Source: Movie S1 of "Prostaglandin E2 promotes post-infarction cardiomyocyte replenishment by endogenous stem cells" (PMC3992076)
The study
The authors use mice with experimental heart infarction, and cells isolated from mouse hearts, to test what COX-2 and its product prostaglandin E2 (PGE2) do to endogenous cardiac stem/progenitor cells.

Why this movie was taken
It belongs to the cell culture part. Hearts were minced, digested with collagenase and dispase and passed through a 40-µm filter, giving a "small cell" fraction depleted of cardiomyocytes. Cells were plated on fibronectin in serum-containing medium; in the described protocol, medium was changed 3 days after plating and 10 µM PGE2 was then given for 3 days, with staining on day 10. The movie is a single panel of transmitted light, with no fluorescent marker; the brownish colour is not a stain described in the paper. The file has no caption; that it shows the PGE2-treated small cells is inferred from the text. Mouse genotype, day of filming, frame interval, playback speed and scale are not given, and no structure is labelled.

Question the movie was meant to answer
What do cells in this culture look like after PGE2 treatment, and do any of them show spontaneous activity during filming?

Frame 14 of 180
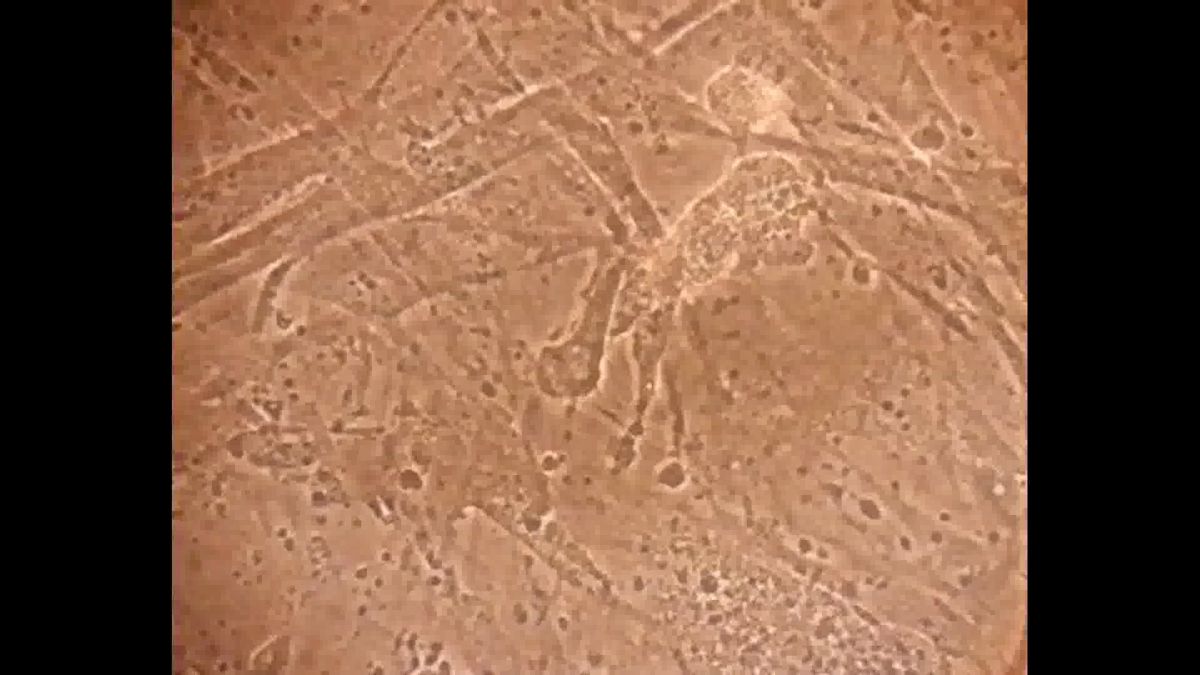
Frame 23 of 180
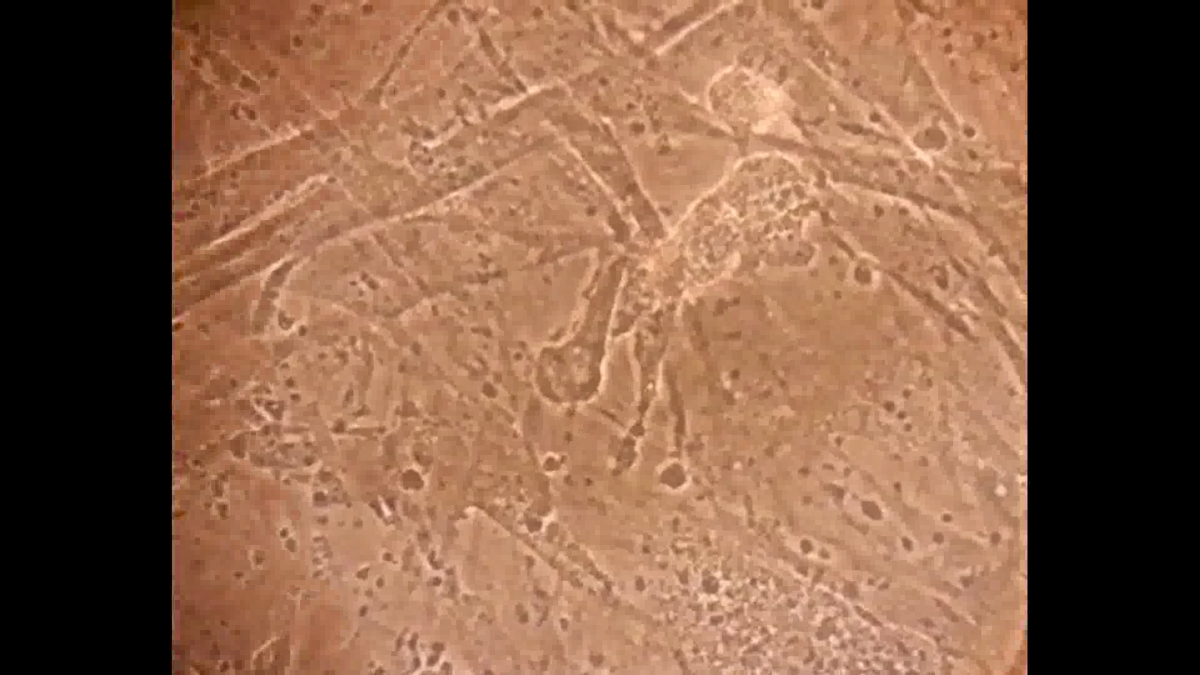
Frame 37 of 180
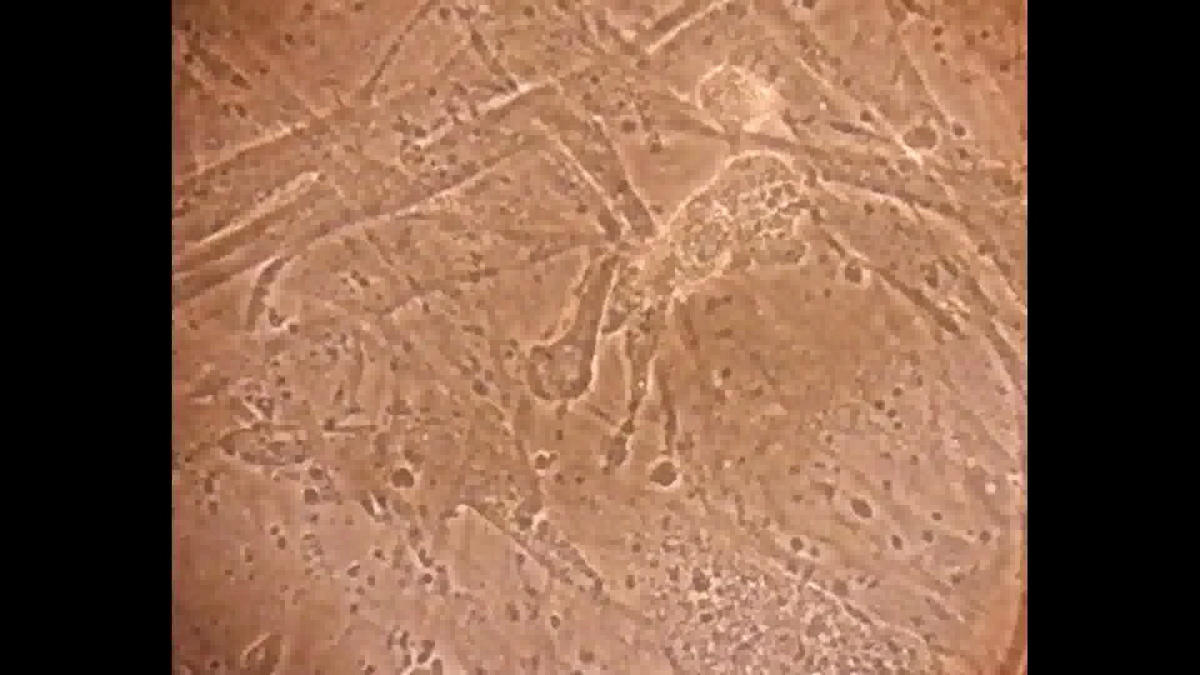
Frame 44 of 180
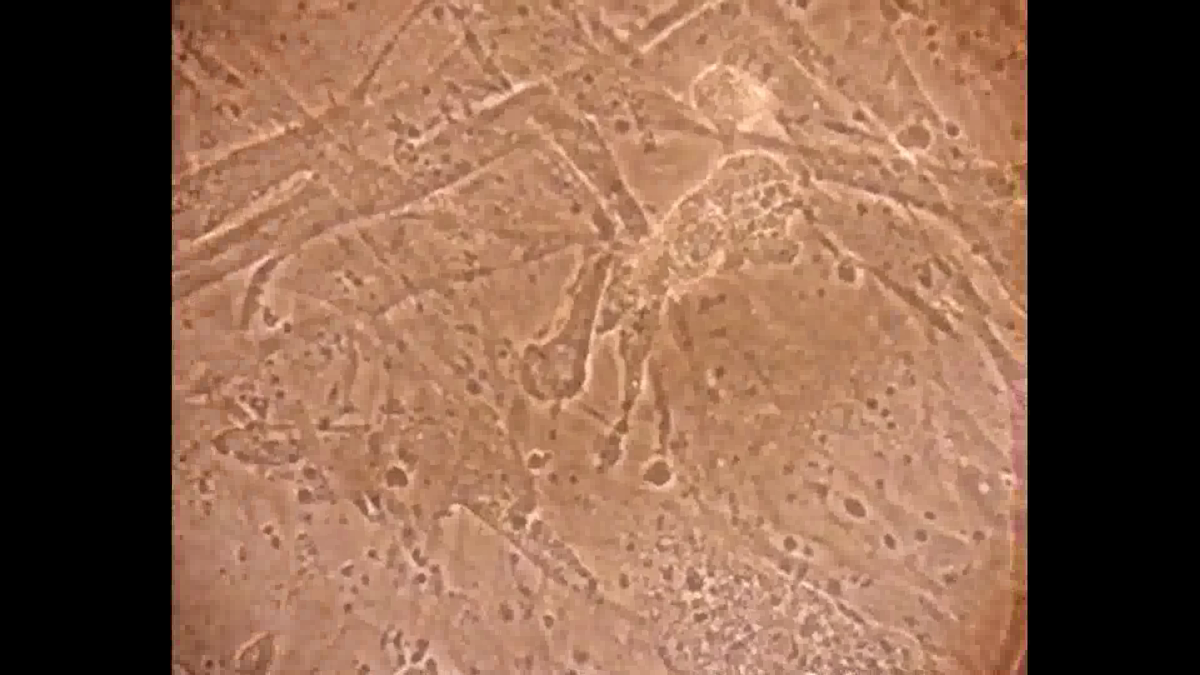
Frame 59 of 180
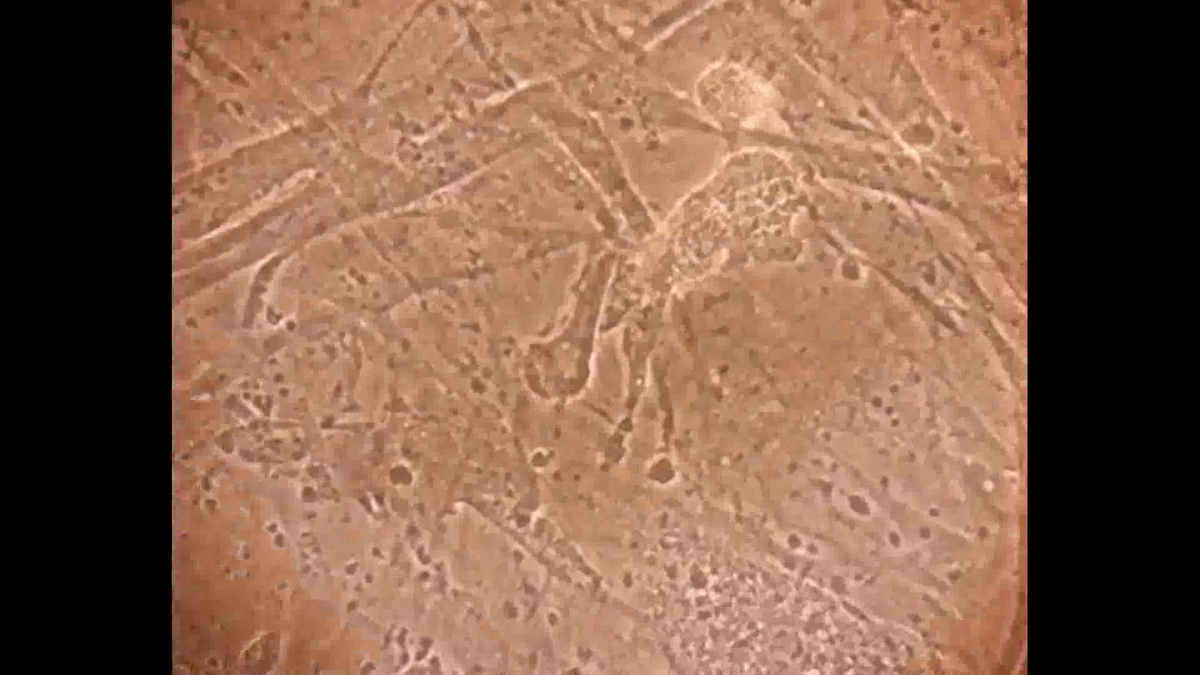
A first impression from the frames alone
One oddly shaped cell beats on its own in a fraction filtered to remove cardiomyocytes. Seen: eleven reversible shortenings of about 5-7%, each quicker to shorten than to lengthen, in a bulb-ended cell that does not resemble a rod-shaped adult myocyte; no second contracting focus was found. Established: beating atypically shaped cardiomyocytes can arise in cardiomyocyte-depleted mouse heart cultures without an added inducer (PMC9313223, PMC5264617). Inference: it is probably cardiac-type muscle. It could be a surviving small myocyte, an atypically shaped cardiomyocyte or a newly differentiated cell, and this single panel cannot attribute it to PGE2.

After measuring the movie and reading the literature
Lone odd-shaped heart cell beats in culture
One club-shaped cell in a mouse-heart culture that had been filtered to remove heart muscle cells contracts eleven times on its own and tugs its neighbours; the paper itself reports such beating, and similar cells are known to arise in such cultures without any drug.

What cannot be tested comes first: the filmed cell was not stained, not lineage-marked and has no vehicle-treated counterpart. Its identity, its origin and any effect of PGE2 are therefore untested. The evidence is one cell in one movie.

What is seen: a club-shaped cell beside a granular body shortens by 5-7% and returns, eleven times. The count does not depend on the detection threshold. Drift was removed and duplicate frames dropped. Both ends move inward, so the cell shortens itself. The intervals, 10-24 frames, are more irregular than frame sampling can explain. Of 22 nearby textured points, 15 move with the beats and all 15 move towards the cell: it tows its neighbours. None of 200 distant points twitches comparably, though movements below about 1.5 pixels would usually have been missed. One detail of the first reading weakens: shortening is quicker than lengthening in 11 of 11 beats at a low threshold but in only 7 of 11 at half depth.

This beating is already in the source paper. The article cites this movie for spontaneously beating cells among PGE2-treated small cells, and a supplementary caption gives PGE2 for 3 days and beating at day 14. Fig S12 shows cTnT-positive small cells rising from about 0.1% to about 1.5% with PGE2, but I found no count of beating cells in vehicle. In the review file, purified Sca-1+ cells neither beat nor formed organised sarcomeres. The dedifferentiation control, Fig S8, concerns Sca-1+ cells in heart tissue three days after infarction, not this dish.

The inference: the nearest outside work describes small interstitial heart cells that pass a 40-um filter, grow into odd, bulged, often arrhythmic beating cells without an inducer, and pull attached cells. The filmed cell shares its unusual shape, irregularity and towing with them. Against this, such cells are extremely rare in liquid medium, usually have more branches, and carry-over alone would not explain the rise in cTnT-positive cells. A surviving, remodelled myocyte fits equally well. I give about 0.75 to an already committed cardiac cell of either kind, about 0.13 to a PGE2-made cardiomyocyte and about 0.1 to a non-cardiac contractile cell.

The deciding experiment is a myocyte label switched on before digestion, with blinded counts of beating cells in vehicle and PGE2 dishes, then PrP and cTnT staining of each beating cell. Interest is low: beating is the declared content of the movie and the alternative origin is in print.

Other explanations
1. PGE2-driven new cardiomyocyte from a progenitor (the authors' suggestion; about 0.13). For: cTnT-positive small cells about 0.1% vehicle v about 1.5% PGE2. Against or untested: no lineage label in this culture; I found no count of beating cells in vehicle; purified Sca-1+ cells did not beat or form organised sarcomeres. PGE2 could instead raise survival, growth or troponin of existing myogenic cells. Fig S8, the dedifferentiation control, is tissue 3 days after infarction and scores Sca-1+ cells, not cultured small cells.
2. Non-cardiac contractile cell, smooth muscle or myofibroblast (about 0.1). For: identity unstained and real time unknown, so an accelerated time-lapse is not formally excluded; asymmetry weak. Against: repeated brief twitches with full return to the resting length; hand-held-type drift and flicker suggest real-time video (inference).
3. Passive motion, camera shake or focus (<0.02). Against: both ends converge after registration; all 15 moving neighbours are drawn towards the cell.

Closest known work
Nearest: PMC3992076 (opened), the source: same cell, beating reported; rhythm, towing and the ACM alternative not given.
PMC5264617 (opened, passages): mouse ACMs through a 40-um filter, beating after about 3 days without hormones or chemicals, pulling a fibroblast sheet at day 20; differs: methylcellulose, no PGE2, identity stained.
PMC9313223 (opened): ACM review; same bulged odd shapes, arrhythmia, towing; differs: mostly semi-solid medium, no PGE2.
PMC2745677 (opened, passages): myocyte lineage tracing of explant outgrowth, the kind of test missing here; it argues against retained myocytes being required for c-kit+ progenitor outgrowth.
PMC2288675 (opened, passages): lineage-traced explant-derived cells lacked substantive spontaneous cardiomyogenic activity in vitro; different preparation.
PMC6382796 (abstract snippet only): diclofenac, a COX inhibitor, enhances direct cardiac reprogramming of fibroblasts, opposite in direction to a simple pro-cardiogenic PGE2 effect; different system.
PMC3440323 (abstract snippet only): prostanoids change beating rate of neonatal rat myocytes.
Left as new: only the numbers for this one cell, and the suggestion that its origin could be an ACM.

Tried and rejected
Camera drift or focus artefact: rejected. Cell dragged by another contractor: rejected, both ends converge and 15/15 moving neighbours go towards it. A first block-flow map flagged spots at right and lower left; they are low-texture, not beat-locked, and stayed at or below 0.56 px rms with textured-point tracking. That block method also failed its sensitivity test (1-px injection only at the 88th percentile) and was replaced. Asymmetry as a cardiac signature: downgraded, 11/11, 9/11 and 7/11 by threshold. Beat depth v preceding interval: no relation, rho -0.07, p=0.85, n=10; depth v time: rho -0.43, p=0.19, n=11. PMC2874186 was not available.

